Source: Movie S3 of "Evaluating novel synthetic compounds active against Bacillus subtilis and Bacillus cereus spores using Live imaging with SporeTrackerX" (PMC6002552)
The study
The authors screen a library of synthetic compounds on spores of Bacillus subtilis and Bacillus cereus, first in bulk cultures, then by following single spores under the microscope with the ImageJ-based software SporeTrackerX.

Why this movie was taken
It is one of four B. subtilis movies (untreated, or treated with C1, C3 or C4). Here, heat-activated spores of strain 168 lie on TSB medium with 1% agarose and germinants (AGFK) at 37 °C, with compound C3, 2-chloro-3-(piperidin-1-yl)naphthalene-1,4-dione, at a sub-inhibitory concentration (3 µg/ml in the paper's table). Single panel, phase contrast, 100x oil objective, no fluorescent marker. Dormant spores look bright in phase contrast; a change from bright to dark is how germination is scored. One frame per minute, printed clock 0 to 270 min; sample preparation took a further 6 min, and the text does not say whether the printed clock includes it. Scale bar 5 µm.

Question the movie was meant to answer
What happens to individual B. subtilis spores, and any cells arising from them, over 4.5 h with this dose of C3?

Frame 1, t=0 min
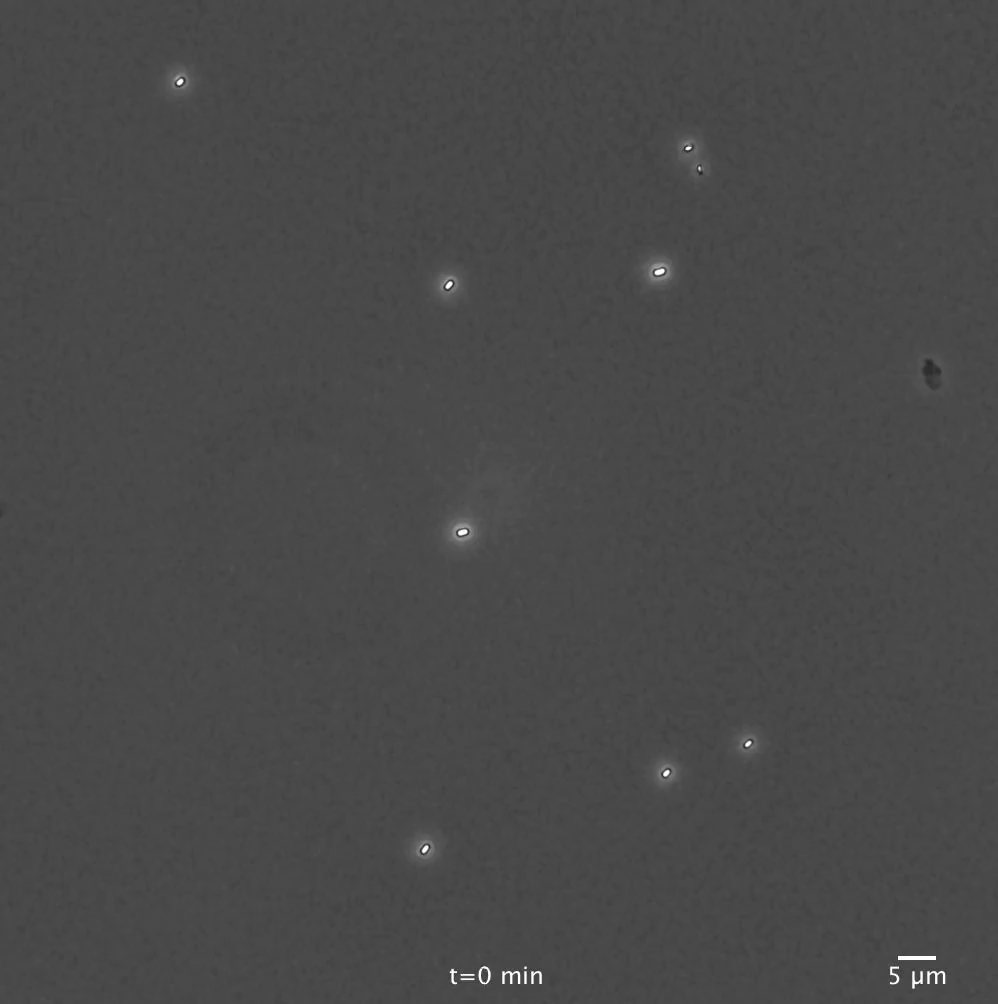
Each dormant *B. subtilis* spore is a metabolically quiet cell whose core is low in water and packed with calcium dipicolinic acid (Ca-DPA), inside a peptidoglycan cortex and a protein coat. That dense core refracts light strongly, so phase brightness reports dormancy. From other work, AGFK (asparagine, glucose, fructose, K⁺) acts through the GerB and GerK receptors in the inner membrane, with alanine in the rich medium able to act through GerA. The spore then releases ions and Ca-DPA, lytic enzymes degrade the cortex, and the core takes up water and turns phase-dark. Resumed metabolism and protein synthesis then support outgrowth, shedding of the coat and division. C3, a chloro-naphthoquinone that could plausibly react with thiols or cycle redox electrons, might act at any of these steps, and following single spores can separate a germination block from slowed outgrowth or growth.

At clock zero the population is still essentially dormant: eight well-separated spores keep bright, dehydrated cores despite heat activation and germinants. A ninth, smaller body beside one of them is only partly bright, so it may be germinating, damaged or tilted. The dark clump near one edge cannot be identified as living from this frame. No cell has emerged, so C3's effect is still open.

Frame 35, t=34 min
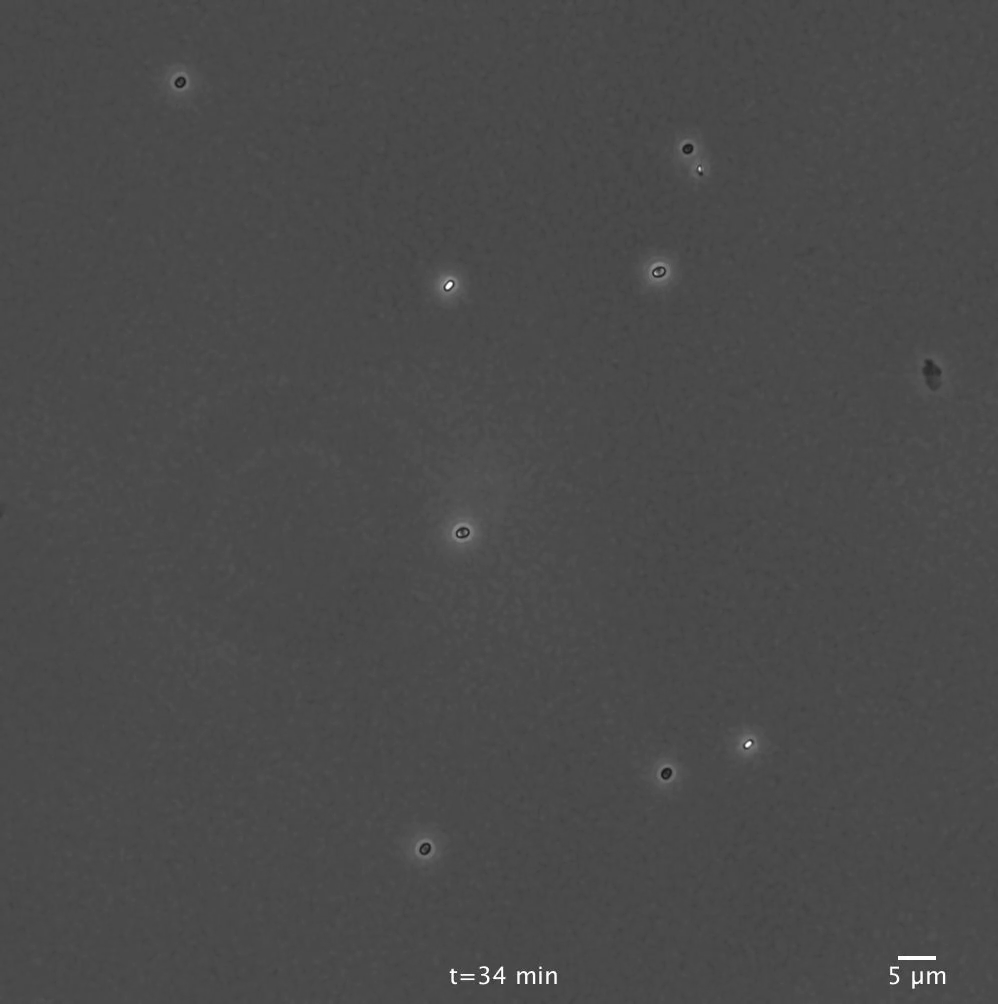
Germination is under way, so 3 µg/ml C3 does not block it: six of the eight spores have lost their bright cores. They switched one by one, two within 6 min, a third by about 10 min, and three more between 11 and 20 min; no others followed by 34 min. Each loss of brightness reports Ca-DPA release and core hydration, and the rounder dark bodies fit a core expanding as its cortex is degraded. The four smaller spores make this drop in only 1 to 3 min, so release is fast once a spore has committed. The two largest take about 4 min and keep greyish interiors, perhaps because hydration or cortex breakdown is slower or less complete in them.

Two spores remain fully bright. In other work, such staggered starts reflect differences in germinant receptor levels. In the study's untreated movie, twelve of thirteen spores darken within about 20 min and one stays bright, so two laggards among eight are too few to blame on C3. The small ninth body has barely changed, which weakens the idea that it is germinating. No cell has emerged, leaving outgrowth as the next step to test.

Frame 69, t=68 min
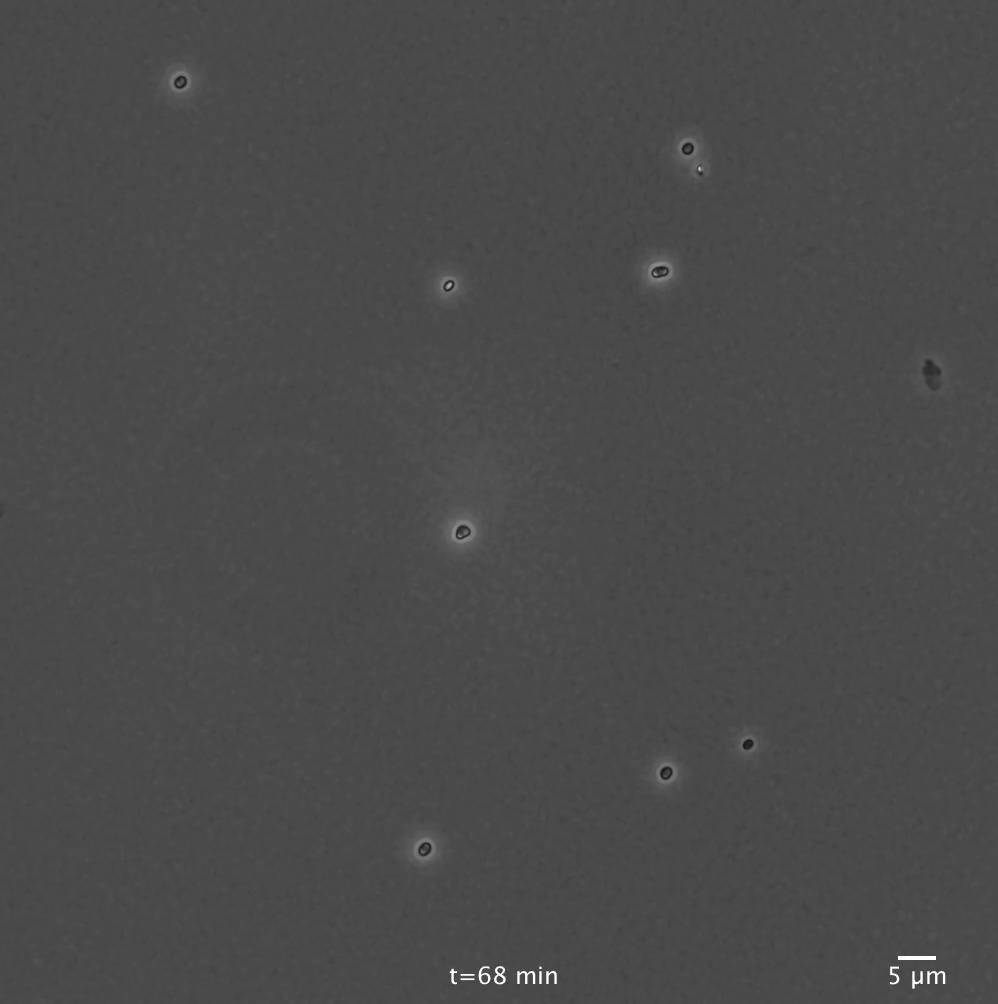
All eight spores have now left dormancy, and two are probably starting outgrowth. Of the two late spores, one goes dark between 53 and 55 min and the other begins its drop at 67 min, still holding a paler centre at 68 min that suggests unfinished hydration. After lags of nearly an hour or more, each makes its main drop within a minute or two, as fast as the early spores, so the lag lies before commitment and Ca-DPA release itself remains fast with C3 present.

The two largest germinated spores advance furthest: one lengthens from roughly 2 to 2.6 µm and the other swells unevenly, consistent with new wall growth pushing against the coat. Their greyish interiors therefore did not mark a lasting handicap. The other four early germinators barely enlarge. In other work, renewed RNA, ribosome and protein synthesis precede escape from the coat [PMC7407066], so some wait is normal. In the study's untreated movie the largest spores also lead and the small ones are mostly still round at this time, but its leaders have already darkened into lobed or elongating cells. C3 may thus be prolonging ripening a little. No cell has clearly escaped its coat.

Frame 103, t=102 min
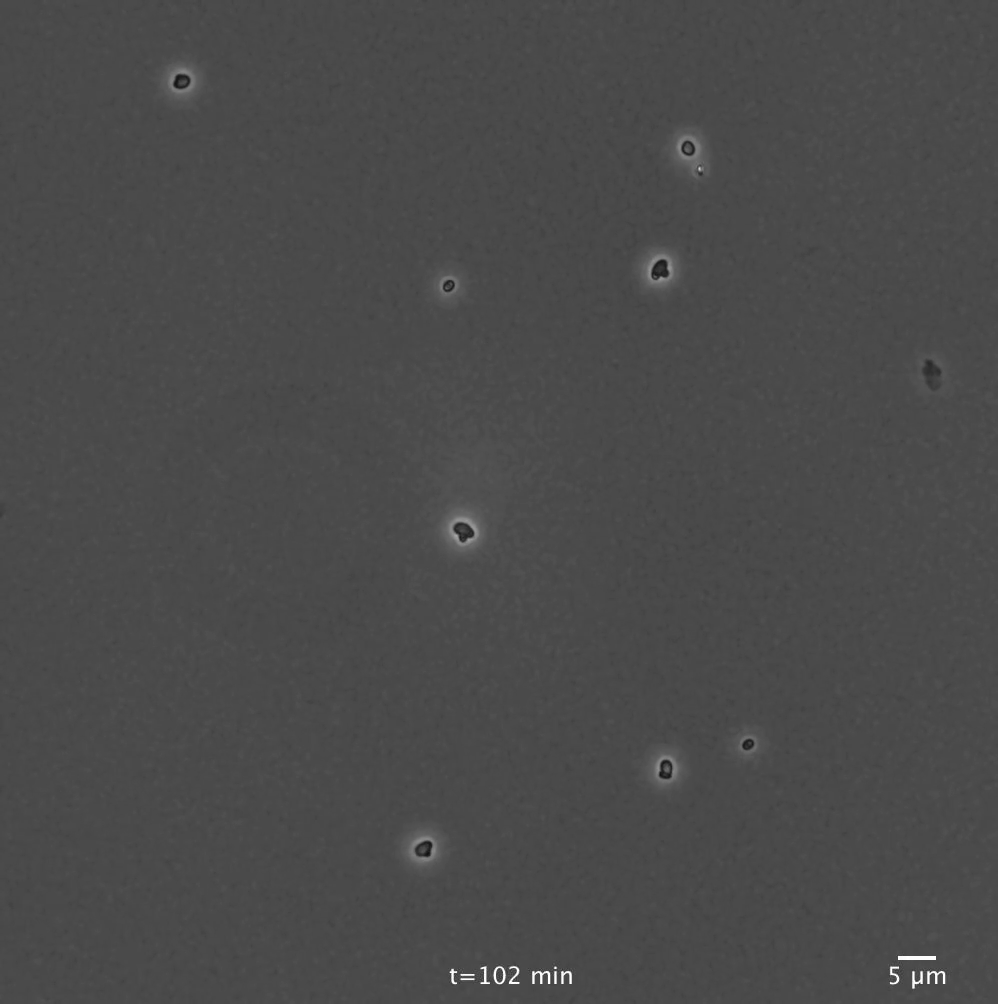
The germinated spores are now moving into outgrowth one after another, so this dose of C3 does not stop renewed metabolism and growth. The two leaders turn from greyish ovals into solid dark, lobed bodies by about 79 to 85 min, and by 102 min they measure roughly 3 µm. The lobes are probably a young cell pushing out of a split coat that still clings to it. One early germinator darkens and becomes angular from about 79 to 85 min, and a second lengthens to about 2.6 µm after 91 min. A third swells and turns pale inside from about 88 to 98 min, then becomes a dark, angular body within a single minute. That abrupt change fits a cell swelling inside its coat until the coat gives way.

The remaining early germinator swells slightly and also pales. Of the two late ones, the last finishes darkening by about 70 to 74 min, and both stay small, as expected from their later start. No straight rod or division has appeared. In the study's untreated movie most cells are already rods of about 3 to 8 µm at this clock time, although germination there began at similar times. The compact forms here therefore suggest that C3 delays coat escape or early elongation, with the caution that this compares one field with another.

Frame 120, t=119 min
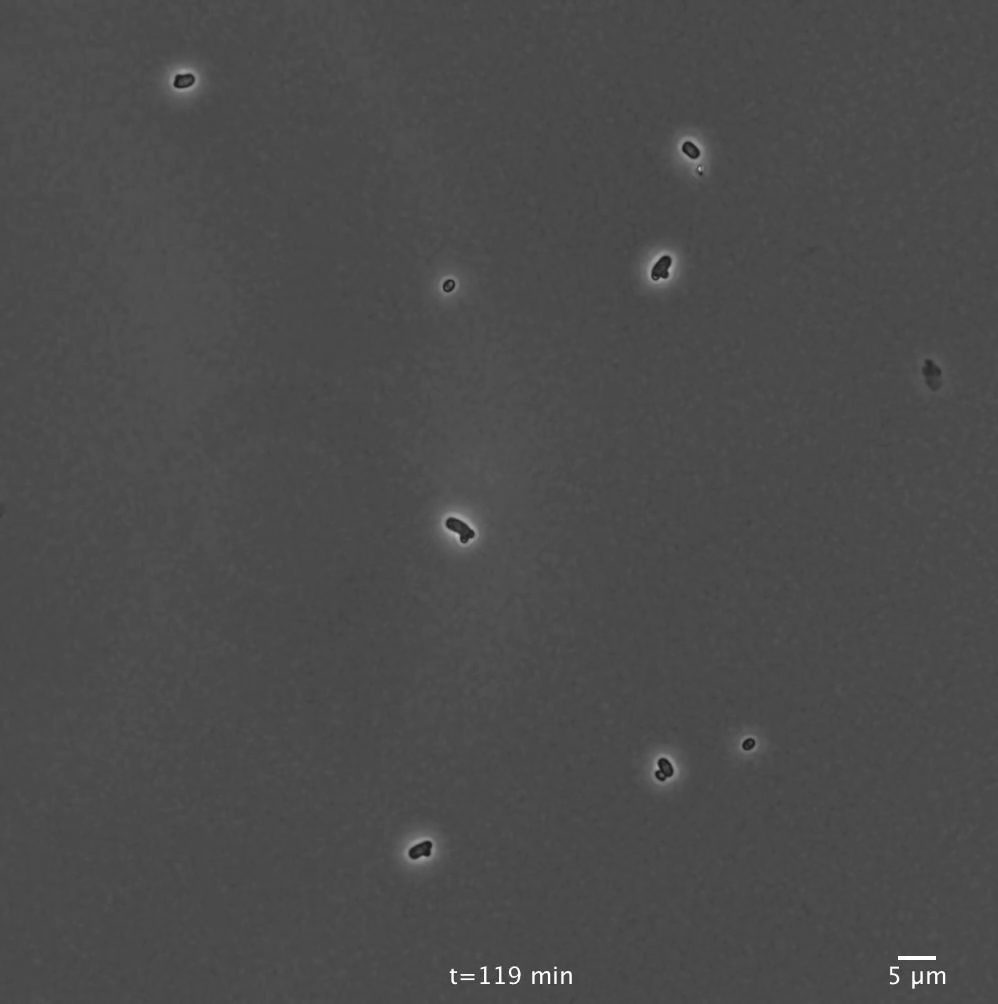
The germinated spores are now turning into rod-shaped cells. The compact, lobed forms at 102 min were therefore mainly cells still caught in their coats, and C3 has not blocked elongation. The leading cell extends steadily from about 3 to 4.5 µm, straightening as it pushes away from a small body at its other end, probably the split coat. The second leader reaches nearly 4 µm with similar remnants at its base. This one-sided emergence fits new wall being inserted along the cylinder while the coat still grips one pole; in other work, MreB-guided synthesis builds that cylinder [PMC6126333].

Two more early germinators lengthen to roughly 3 to 3.5 µm, and another, between about 104 and 106 min, develops a cleft separating it from a small rounded body, probably its coat. The sixth, previously only swollen, becomes a 2.5 to 3 µm oval, mostly after 108 min. All six early germinators are thus in outgrowth. The two late spores barely change, consistent with ongoing ripening, though C3 inhibition remains possible. No division is visible.

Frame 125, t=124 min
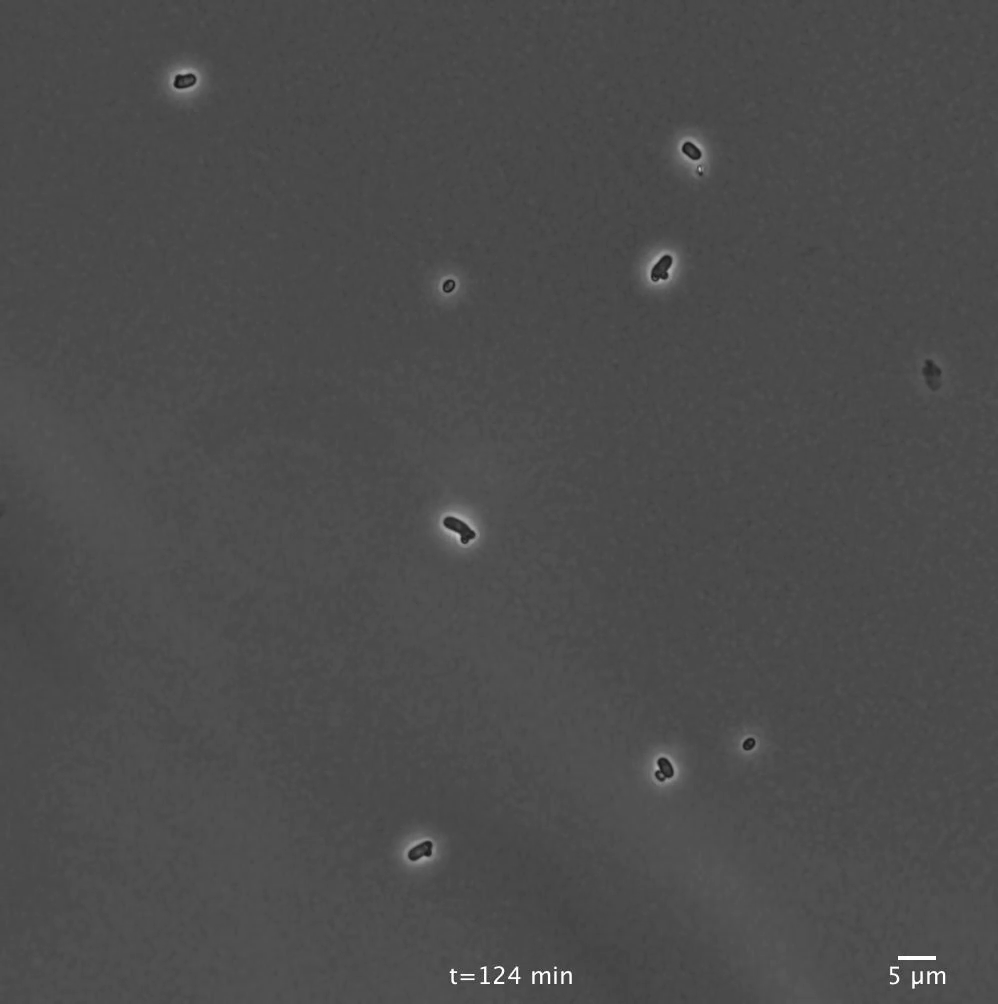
The outgrowing cells keep elongating with C3 present, and none changes stage in these 5 min. The leading cell gains a few tenths of a micrometre, reaching about 5 µm. Its free pole moves away while the probable coat remnant stays at its base, which still fits wall synthesis along the cylinder with the coat holding the other end. The other five early germinators lengthen by no more than about 0.3 µm, close to measurement error. For cells this short, that is still roughly a tenth of their size, so the small absolute gain does not mean growth has stalled, and 5 min is too brief to give a rate.

The two late spores remain small dark ovals. They are only about 55 to 70 min past their loss of brightness, whereas several early germinators took 60 min or more to change shape, so ripening at the pace of the others explains their wait without a separate block. No septum, division or lysis is visible.

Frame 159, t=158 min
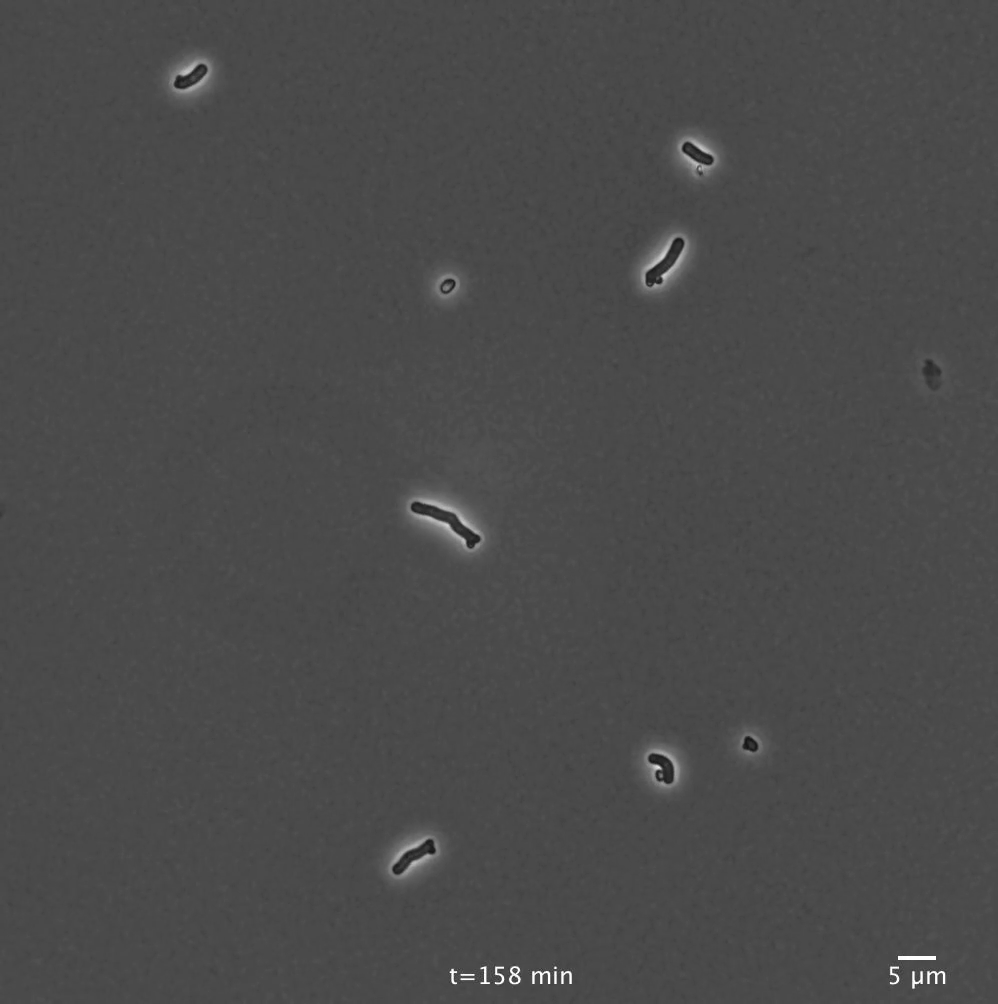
The six early germinators have moved from coat escape into sustained rod growth, so this C3 dose permits vegetative elongation. The leading cell roughly doubles, from about 5 to 10.5 µm, and the second leader goes from nearly 4 to 7.5 µm. That is a length doubling in about 31 to 36 min, with faster absolute gain late on, as expected when a longer cylinder has more sites of wall insertion. The smaller early cells grow more slowly: their projected area takes about 40 to 55 min to double, against about 30 min for untreated rods of the same size in the study's control movie. C3 therefore probably slows early growth without stopping it.

Coat remnants stay at several cell bases, and one cell curves around its remnant, probably because the coat restrains growth on that side. The leader bends near its middle from about 152 min and another rod kinks by 158 min. These may mark new septa, since *B. subtilis* daughters often stay joined, but buckling is possible and no separation is visible.

One late spore becomes angular from about 141 min, starting outgrowth. The other enlarges slightly and turns pale inside, the same look one early germinator had just before it broke out of its coat, so it is probably swelling inside its own coat rather than losing its contents.

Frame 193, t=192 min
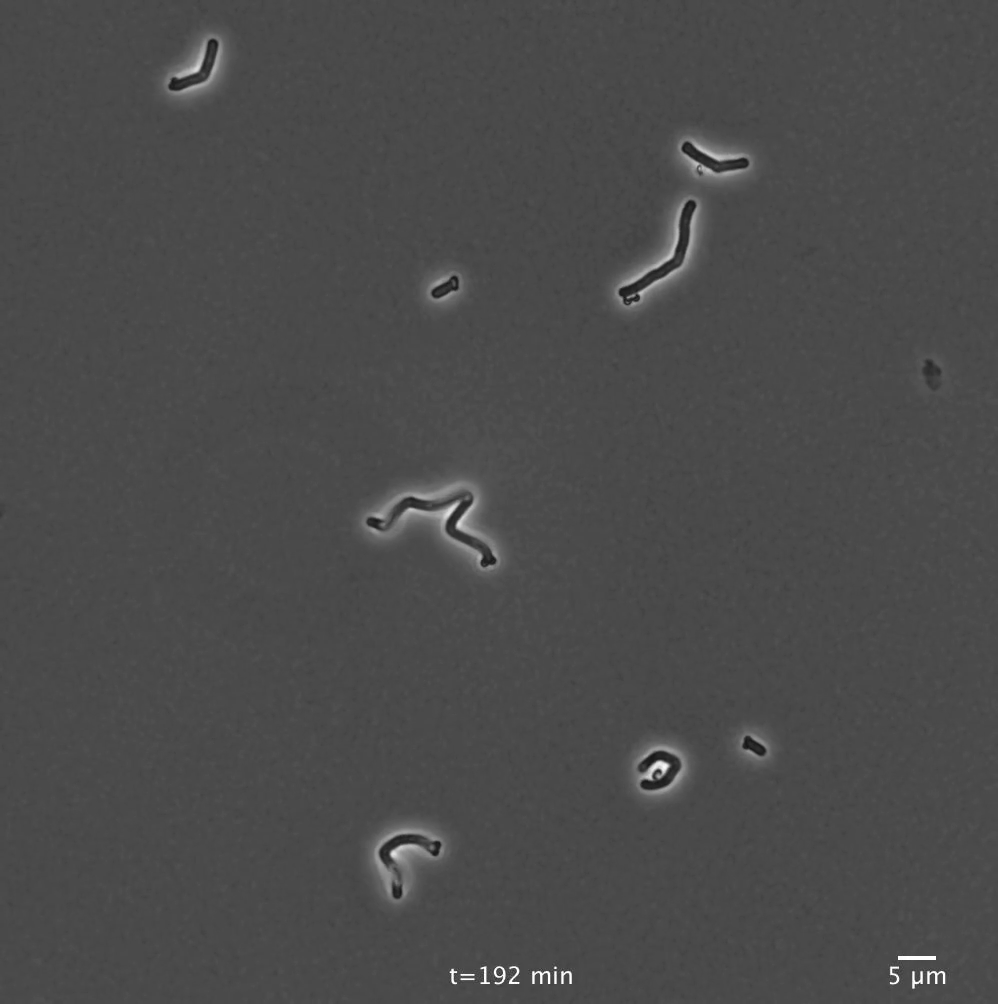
All eight cells are now growing as rods, so this dose of C3 stops none of the spores from producing a growing cell. The leader lengthens from about 10.5 to 27 µm and the second from 7.5 to 17 µm, doubling in roughly 25 to 30 min, faster than before. The other four early germinators about double, one curling around its coat.

The rods fold into sharp, lasting angles, often near the middle, that deepen as the arms lengthen. This favours septa between joined daughters acting as hinges, though none is resolved. In the study's untreated movie, a filament of about 29 µm already shows a clear mid-chain gap, and its halves then slide past each other as separate cells. The leader is nearly as long without such a gap, so daughter separation, septum formation, or both, may lag with C3. Pale stretches in the leader and one other rod are probably segments buckling out of focus; lysis is not excluded.

The pale late spore stays pale until 175 min and is a dark, angular body with a coat at one end one minute later, then a short rod. The abruptness suggests sudden coat escape, or an upright cell tipping flat. The other late spore reaches about 3 µm.

